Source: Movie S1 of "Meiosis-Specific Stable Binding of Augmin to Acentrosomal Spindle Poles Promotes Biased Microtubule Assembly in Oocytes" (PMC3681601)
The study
The authors use live imaging, immunostaining and photobleaching in Drosophila melanogaster oocytes, whose meiotic spindle forms without centrosomes. They ask what Augmin, a complex that recruits γ-tubulin to microtubules, does there, and whether it is regulated differently in meiosis and mitosis.

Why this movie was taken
It is the wild-type reference for a comparison with oocytes lacking the Augmin subunit Wac (Movie S2). One live wild-type oocyte expresses Rcc1-mCherry, used to follow the chromosomes; it is the only signal, shown in grey, and the spindle is not labelled. The study followed oocytes from nuclear envelope breakdown onwards; no clock is printed. By the general methods, frames are maximum projections of z-sections 1 µm apart from a spinning disc confocal, taken every 1 to 2.5 min; the exact interval here is not stated. The movie covers 100 min in total; the frame is 30 µm wide (about 0.1 µm per pixel). Single panel.

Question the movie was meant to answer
How do the chromosomes move and arrange themselves over time in a wild-type oocyte in meiosis I?

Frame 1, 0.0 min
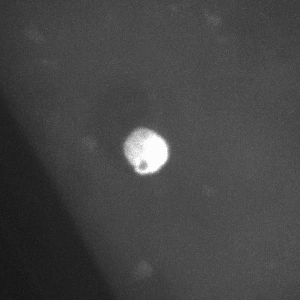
A Drosophila oocyte builds its first meiotic spindle without centrosomes. Its four bivalents (X, 2, 3 and the tiny fourth) wait through prophase packed into one chromatin ball, the karyosome. From work on this system, once the nuclear envelope breaks down, microtubules gather around the chromosomes, and motors and crosslinkers sort them into a bipolar array. Homologous centromeres are then pulled toward opposite poles while chiasmata, or heterochromatin pairing in the fourth, hold partners together until the metaphase I arrest. Augmin recruits γ-tubulin to existing microtubules so that they seed more. This wild-type oocyte sets the normal chromosome behaviour against which loss of Wac will be judged. Rcc1, the chromatin-bound activator of Ran, marks the chromosomes, so spindle forces must be inferred from their movement.

The chromosomes are still gathered in the karyosome, a compact, rounded mass about 4.5 µm across and roughly 10 µm from the oocyte edge, with no separate bivalents or stretched axis. Rcc1 is uneven within it, leaving a dimmer side and a small poor pocket, perhaps from differing chromatin thickness or Rcc1 binding. No Rcc1-filled nucleus surrounds it, which fits an opened envelope but does not prove it. The spindle has probably barely begun to act on the chromosomes.

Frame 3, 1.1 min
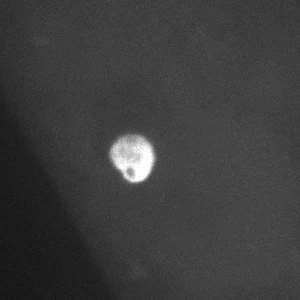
The karyosome shifts within the oocyte while its chromosomes stay together: it has moved about 1.5 µm, mostly toward the nearby oocyte edge, and faster in the second half of the interval. Because that edge barely moved, drift of the whole oocyte explains little of this. Faint cytoplasmic patches shift in differing directions, so local cytoplasmic flow may be carrying the mass. Early microtubules pushing or pulling on it are another possibility, but with the spindle unlabelled the two cannot be separated.

The outline is also becoming less round. A shallow notch now sets off the lobe holding the Rcc1-poor pocket, and the mass has lengthened slightly along that side. The pocket persists at the same spot, so it belongs to the karyosome's organisation, perhaps chromatin wrapped around an Rcc1-poor space. The dimmer area has spread, but a small rotation or change in focus could do this. The lobe may be an early loosening of the karyosome, or just a different view of it; no bivalent has separated.

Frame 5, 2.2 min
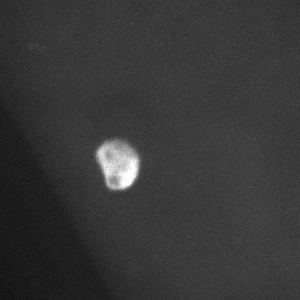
The karyosome keeps travelling toward the nearby oocyte edge without dispersing. It has covered about another 1.6 µm, at much the same pace as before, and its centre is now roughly 7 µm from the edge. The edge shifted by only about 0.3 µm, so the mass is moving within the oocyte. A faint cytoplasmic patch farther along the edge also shifted partly in this direction, which fits flow, though microtubule pulling or pushing remains possible.

The karyosome is also deforming, from about 4.6 by 4.9 µm to 4.3 by 5.3 µm. Its side facing the edge has flattened and the notch has smoothed out, which weakens the idea that the lobe was a separating bivalent. The Rcc1-poor pocket keeps its relative place, arguing against a large in-plane rotation, but is broader, and a second dim spot appears at the opposite end. The chromatin may be loosening or tilting; the general dimming, shared by the cytoplasm, does not itself show Rcc1 loss. No bivalents separate.

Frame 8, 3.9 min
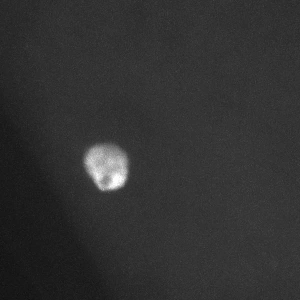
The karyosome is still carried as one unit, and no sustained force is yet stretching its chromosomes along an axis. It has moved another 1.2 µm or so toward the oocyte edge, while the edge itself shifted by no more than about 0.3 µm. Most of this travel is therefore movement within the oocyte, and the centre now lies about 5.6 µm from the edge. The approach has slowed to roughly half its previous pace, so whatever carries the mass, flow or microtubules, is weakening.

The mass has shortened back to about 4.5 by 4.8 µm, so the earlier lengthening did not begin a lasting elongation. The Rcc1-poor pocket persists in the now tapered end, while fainter hollows separated by brighter strands appear elsewhere and then soften. These may be gaps between packed bivalents, seen as the mass tilts or its chromatin shifts. Early microtubules may be jostling it, but no bivalent has left and no bipolar pull is evident.

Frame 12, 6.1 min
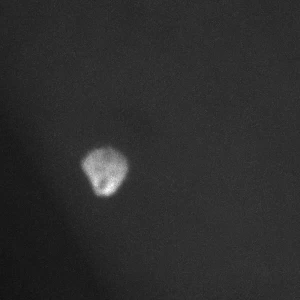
The karyosome's travel has nearly stalled while its shape keeps changing, so deformation now dominates over transport. It moves only about 0.4 µm in 2.2 min, mostly in the first half, far slower than before. The oocyte edge is too blurred to show whether even this shift is relative to the cell. Whatever carried the mass, flow or microtubules, has weakened or is now balanced.

The chromosomes are settling into a blunt wedge, about 4.8 by 5.1 µm. The end holding the Rcc1-poor pocket has narrowed, and an angular shoulder has formed at the broad end, on the side facing the oocyte edge. Both were present at mid-interval and persisted, so they are more than flicker. The pocket has stretched into a slit along the taper, with Rcc1-rich chromatin flanking it. Early microtubules may be pulling on local regions, perhaps at centromeres, although tilting could contribute. With several corners and no two opposed tips, there is no clear bipolar stretch, and no bivalent has separated.

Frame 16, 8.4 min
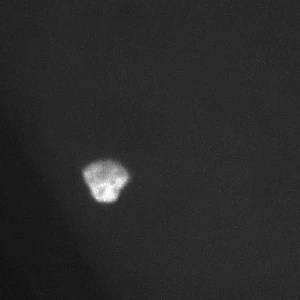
The karyosome is moving again, and its chromosomes are becoming more distinctly lobed while staying in one mass. It travels about 1 µm, more in the second half, running mostly along the oocyte edge instead of toward it. The stall was therefore temporary, and flow or microtubule forces could drive the new movement. Its trailing side advances more than its leading side, so the mass shortens from about 5.1 to 4.4 µm along the taper while its width holds at about 4.7 µm.

A second shoulder has formed away from the oocyte edge, with a notch late in the interval setting off the blunt narrow end. Two shoulders now face each other, possibly where early microtubules pull, but their unchanged spacing gives no sign of bipolar stretch. Rcc1 brightens in the narrow end while the cytoplasm dims slightly, and the slit there shrinks. Chromatin may be packing closer or bivalents rearranging, although tilting could produce the same look. No bivalent has separated.

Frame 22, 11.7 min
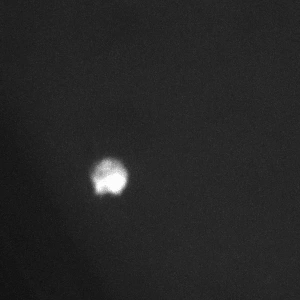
The chromosomes draw into a smaller, more intensely Rcc1-labelled mass while staying together, shrinking from about 4.8 by 4.5 to 3.8 by 3.9 µm across. Rcc1 rises sharply early in the interval at the formerly narrow end, leaving a dimmer cap opposite; the cytoplasm does not brighten, so this is local to the chromosomes. Closer packing or more bound Rcc1 could explain it, but so could the mass turning its long axis toward the viewer, so true compaction is unproven.

The outline passes from lopsided to five-cornered and finally rounded, with a cleft between two unequal bumps at the Rcc1-rich end. The facing shoulders have gone, so they were not the start of a lasting bipolar stretch. The bumps may be neighbouring bivalents or chromatin tugged by early microtubules, but both face the same way. Net travel is only about 0.5 µm, so internal rearrangement or turning dominates, and no bivalent has separated.

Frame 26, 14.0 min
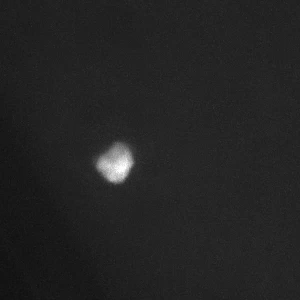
The karyosome moves away from the nearby oocyte edge, reversing its earlier approach, while its chromosomes rearrange without dispersing. It travels about 1.5 µm, roughly 1.2 µm of that inward, slowly at first and faster late in the interval. The edge is too blurred to exclude some whole-oocyte drift, but a reversal argues against steady one-way transport. Fluctuating flow or unbalanced microtubule forces fit better.

Midway, the smaller bump swings to face the oocyte edge as an Rcc1-rich spot, set off from the larger bright region by a dimmer seam, and dimmer chromatin occupies the former cleft. The spot then blends into a blunt corner of a kite-shaped mass about 3.8 by 4.2 µm. It may be part of a bivalent shifting against its neighbours, or a bump turned into view.

Rcc1 also falls back and evens out, losing about a fifth of its mean signal on the chromosomes, roughly twice the cytoplasm's loss. The previous brightening was therefore not lasting compaction; turning of the mass or transient packing is likelier. No bivalent has separated, and no bipolar stretch is evident.

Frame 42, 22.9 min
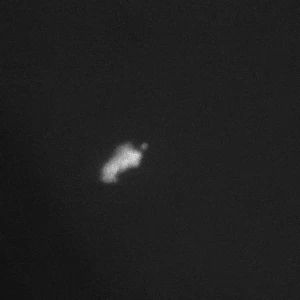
The chromosomes are being drawn out of their compact mass, but the first stretch does not hold and the pull only now seems to settle on an axis. The mass rounds up with even Rcc1 near 15 min, lengthens from about 16 min, and by 18.4 min extends a dimmer arm away from the nearby oocyte edge, leaving most chromatin in an Rcc1-rich end nearer the edge. Its long axis swings by about 35°, and by 21.8 min the arm is gone and the mass has shortened from about 5.2 to 4.4 µm. The arm may have been a local, unbalanced pull, or a turn of the whole mass.

The chromosomes then redistribute, from one image to the next, into a bent bar about 5 µm long and 2 to 3 µm wide, turned roughly 45° from the arm and pointing inward from the oocyte edge. A dot about 0.6 µm across now sits just beyond its inner end. Its size fits a fourth chromosome, which in Drosophila oocytes always lacks crossovers and is known to move apart from the main mass in prometaphase (PMC2615114), but it appears only in this last view and its identity is a guess. No matching dot lies at the other end, so the bar fits emerging bipolar forces, probably from bundling microtubules, without proving that homologous centromeres are bi-oriented.

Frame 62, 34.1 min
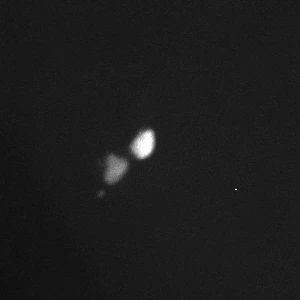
The spindle now draws the chromosomes out along the same axis, which supports an emerging bipolar array. The inner dot persisted and moved outward, and by 26.8 min a fainter one projected from the opposite end, as separate lumps appeared in the main mass. These probably are the two homologous fourth chromosomes. The inner dot is later lost to view, perhaps as the knob on the stretched chromatin's tip.

By 28.5 min the mass has split into a smaller inner and a larger outer group about 4 µm apart. A strand then bridges them, and the inner group stretches into a rod about 5 µm long, touching its neighbour, before shortening abruptly into a bright, compact body. A dot again lies beyond the outer group. This unequal, reversible separation fits bivalents shifting under unbalanced pulls in prometaphase better than anaphase, when homologues would part for good. Stretched chiasma-linked arms could form the bridge. The inner group's brighter Rcc1 may reflect denser packing or a changed tilt.

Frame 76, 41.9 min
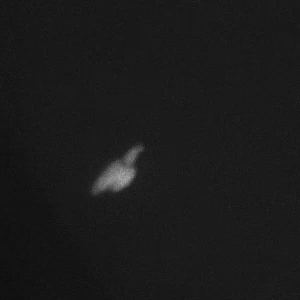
The spindle first spreads the chromosomes along its presumed axis and then brings most of them back together, which supports prometaphase shifting over anaphase. By 36.9 min they form a chain about 10.5 µm long: three larger bodies and the outer dot. The three may be the X, second and third bivalents, sliding separately, and the dot a fourth chromosome, but Rcc1 cannot identify them.

The chain then regroups in changing partnerships. The two inner bodies join, leaving a gap to the outer one by 39.1 min; by 40.8 min most chromatin has joined the outer group, leaving one small inner body. That body now touches the main mass as a tapered arm, and the whole complex spans about 7.3 µm. Microtubule pulls toward both poles, still unequal, could draw bivalents toward a shared position while chiasmata hold homologues together.

The outer dot has merged into the tapered end or is hidden by it. The inner group's extreme brightness has gone, so it was probably transient overlap or tilt, not lasting compaction.

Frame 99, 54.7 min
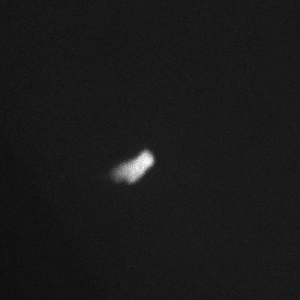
The spindle gathers the chromosomes into one mass, though not in a single step, which suggests congression by trial and correction. The inner arm retracts by about 43 min, leaving a dot at its tip. From about 46 min a smaller, probably bivalent-sized body slides out on the opposite side, and by 48.0 min it lies about 3 µm centre to centre from the large oval mass. It rounds up near 50 min, stays in contact with the mass as a separate lobe until 52.5 min, and has merged by 53.6 min, so this is again prometaphase shifting, not anaphase.

The inner dot, probably a fourth chromosome, moves out and back independently. A second, smaller spot briefly lies between it and the mass, perhaps its homologue or a stretched chromatin thread. At 51.4 and 52.5 min a barely visible dot also lies beyond the smaller body, while the inner dot is still out. This fits two fourth chromosomes drawn toward opposite poles, but neither dot is resolved at the end.

The final mass is about 4.8 µm long, against roughly 7 µm before, and has shifted about 1.5 µm inward since 52.5 min. Rcc1 is brighter inward, with a blurred outer end, so tilting may contribute to the shortening. Stable metaphase alignment is not yet shown.

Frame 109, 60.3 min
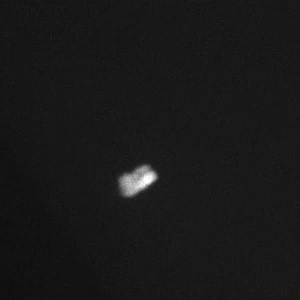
The spindle keeps the chromosomes together throughout this interval while they rearrange side by side, which strengthens the case for congression. No large body slides out as one did before. The mass changes only modestly, from about 4.8 by 2.4 µm to 4.3 by 2.6 µm, and its blurred outer end becomes a sharper, blunt face.

Near 58 min a small point projects from the inner tip and is gone by 59.2 min, perhaps a fourth chromosome or a centromere region briefly pulled poleward. By 60.3 min a dimmer cleft divides the inner end into two roughly parallel lobes, one much richer in Rcc1. These may be neighbouring bivalents lying along the presumed spindle axis, as expected when both poles pull on them, although a roll of the mass could also bring one out from behind another.

The whole mass also shifts about 1.5 µm, mostly along the oocyte edge and after the point appears, while its axis swings by about 15° and back. Spindle movement or flow could carry it. The compact state still needs to persist before it counts as metaphase.

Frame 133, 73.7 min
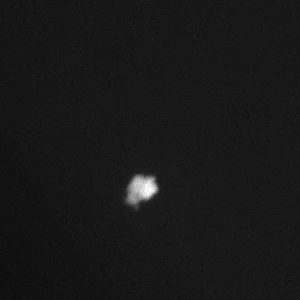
The spindle keeps all the large chromosomes in one mass while still tugging at its ends, as expected late in congression, when opposed pulls nearly balance. No large body has left since the last one rejoined. The mass shortens only slightly, from about 4.3 to 3.9 µm, and tilting could account for that.

Bivalents probably still shift inside it. From about 63.7 min the two parallel lobes give way to three, one of them dimmer, around a small gap that is clearest at 66.5 min and then closes. From then on a faint point projects on the side toward the oocyte edge and persists, perhaps a fourth chromosome or a centromere region under poleward tension. At 69.8 min a knobbed arm reaches inward, roughly opposite, stretching the whole complex to about 5 µm. It thickens and shortens over the next few minutes and has retracted by 73.7 min, leaving two bumps. These projections suggest pulls toward both poles, with chiasmata probably resisting separation.

The arm briefly tilts the long axis toward the interior, but most of that turn is lost when it retracts. The chromosomes are compact but not yet still.

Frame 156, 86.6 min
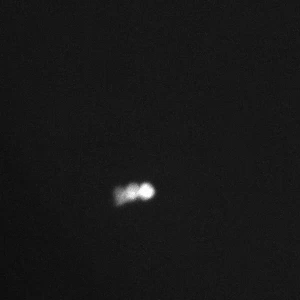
The spindle has not yet fixed the chromosomes in a metaphase arrangement: it keeps them together but still draws one part out. By 74.9 min dimmer chromatin reaches toward the oocyte edge as a knobbed arm, while the rest draws into a more compact, Rcc1-rich body. The arm persists until about 85 min, longer than the previous inward arm; earlier images often repeat while these mostly do not, so label times may understate it. Sustained poleward pull is likely, perhaps with arm or centromere chromatin stretched from a bivalent.

The chromosome axis also turns by roughly 30° in the image plane, fairly steadily, probably as the spindle rotates. The main body narrows into two lobes by 84.4 min, and by 86.6 min the chromosomes form a touching chain of three, about 4.4 µm long against 3.9 µm: a round bright inner body, a middle one and a broad, dim outer one. These may be the three large bivalents, strung along the spindle or seen side by side across it. Contact persists and no two equal sets part, which argues against anaphase. The unequal Rcc1 may partly reflect depth or overlap.

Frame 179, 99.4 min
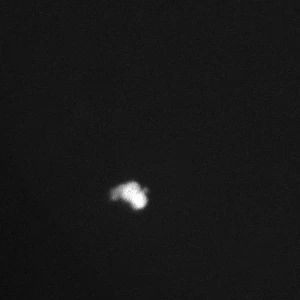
The spindle closes the chain of three back into one mass, and the chromosomes then hold nearly the same arrangement for about 10 min, their steadiest so far. By 88.8 min the round inner body has slid about 1 µm around its neighbour. The two now lie side by side, at a steep angle to the presumed spindle axis, while the dimmer outer chromatin remains as a tapered arm. The chain was therefore a passing rearrangement, although tilting could contribute.

From 89.9 min a dot about 0.6 µm across emerges on the inner side, roughly opposite the arm. It stands free by 91.1 min, lies farthest out, about 1 µm from the mass, at 92.2 min, and is drawn back into contact by 92.7 min. It fades, then stays from about 94 min as a small knob. It is probably a fourth chromosome making a short poleward excursion and returning, with no matching dot resolved. In other Drosophila oocytes, chromosomes without crossovers are likewise retracted to the main mass before metaphase arrest (PMC2615114).

Opposed projections around a compact centre fit bioriented bivalents whose chiasmata resist separation. With no anaphase visible, the chromosomes seem to approach a metaphase I-like balance, but the lopsided arm and short steady period leave stable arrest unproven.

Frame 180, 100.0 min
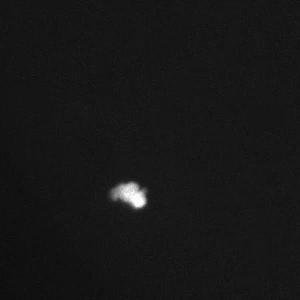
The chromosomes essentially hold their arrangement as the movie ends, still about 3.7 µm across, with the arm toward the oocyte edge and the small knob, probably a fourth chromosome, roughly opposite. The knob sits slightly closer to the mass, and the Rcc1-richest body stands out a little more from its dimmer neighbour. Bivalents may be making small adjustments, but over 0.6 min such differences could be flicker or slight tilt. Contact between all the large bodies persists, and no anaphase is visible.

Over the whole movie, this wild-type oocyte's chromosomes stayed in a karyosome, spread along one axis as separate bodies, then regrouped through repeated excursions. Opposed spindle pulls, with chiasmata holding homologues together, probably explain this congression. The result is a compact but uneven, metaphase I-like group. Whether it is a lasting arrest, and how much depends on Augmin, this movie alone cannot show; that needs comparison with the Wac-deficient oocyte.

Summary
In Drosophila oocytes, microtubules are known to assemble around the chromosomes without centrosomes and become sorted into two poles. Opposed pulls on homologous centromeres, resisted by chiasmata, then balance the bivalents. Here Rcc1 shows only the chromosomes, so these forces are inferred. From 0 to about 15 min the chromosomes stayed in one karyosome, which travelled toward the oocyte edge, stalled near 6 min, changed shape and moved back inward. A first arm (18 to 21 min) swung round and was lost; at 22.9 min the mass became a bent bar about 5 µm long with a small dot, probably a fourth chromosome, at its inner end. The chromosomes then split into unequal groups (28.5 min) and spread into a chain about 10.5 µm long (36.9 min). They regrouped, with one bivalent-sized body sliding out again from about 46 min and merging back by 53.6 min. After that the large bodies stayed in contact, despite arms and a brief chain at 86.6 min. From about 90 to 100 min they held a compact, lopsided arrangement, while a dot moved out about 1 µm and returned. No anaphase was visible.

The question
The movie answers this partly. It shows clearly that wild-type chromosomes move from a rounded karyosome (0.0, 6.1 min), through stretching along one axis (22.9 min) and separation into several bodies (28.5 to 41.9 min), back to one compact group (60.3, 100.0 min). The route is reversible: bodies leave and rejoin, so congression looks like repeated correction. Other work describes chromosomes without crossovers leaving and rejoining the main mass before metaphase arrest (PMC2615114); the dots here behave similarly, but here larger bodies moved too. In Movie S2 the Wac-deficient oocyte also leaves the karyosome stage, but over its last 20 min its chromosomes are still strung out over about 9 to 14 µm, usually in separate bodies, against about 4 µm here. That fits a role for Augmin in gathering them, but one oocyte of each kind cannot establish it. The final order is less clear. Individual bivalents cannot be identified, poles and centromeres are unlabelled, and tilt can mimic compaction. Durations are approximate, because many images before about 76 min are repeats and later ones mostly are not; the steady end, about 10 min by the labels, could be longer.

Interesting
First, the karyosome moved roughly 4 µm in 4 min, mostly toward the oocyte edge, before any lasting stretch, and later moved back inward. Flow or unbalanced early microtubules could carry it. The movement is fairly certain, its cause unknown. Imaging microtubules and tracer particles together, with and without colchicine, would help separate the two.

Second, an Rcc1-poor pocket kept its place in the karyosome for about 6 min. It could be a gap in the chromatin or a domain that excludes Rcc1. The pocket is clear here, its nature a guess. Histone and Rcc1 labels, with high-resolution z-stacks, would distinguish these.

Third, late in the movie an arm toward the oocyte edge lasted about 10 min (75 to 85 min) while the chromosome axis turned about 30°. It could be a bivalent under unequal tension as the spindle rotates. My confidence is moderate for the arm, low for the mechanism. Centromere and tubulin markers, plus laser cutting of microtubules beside the arm, would test it.

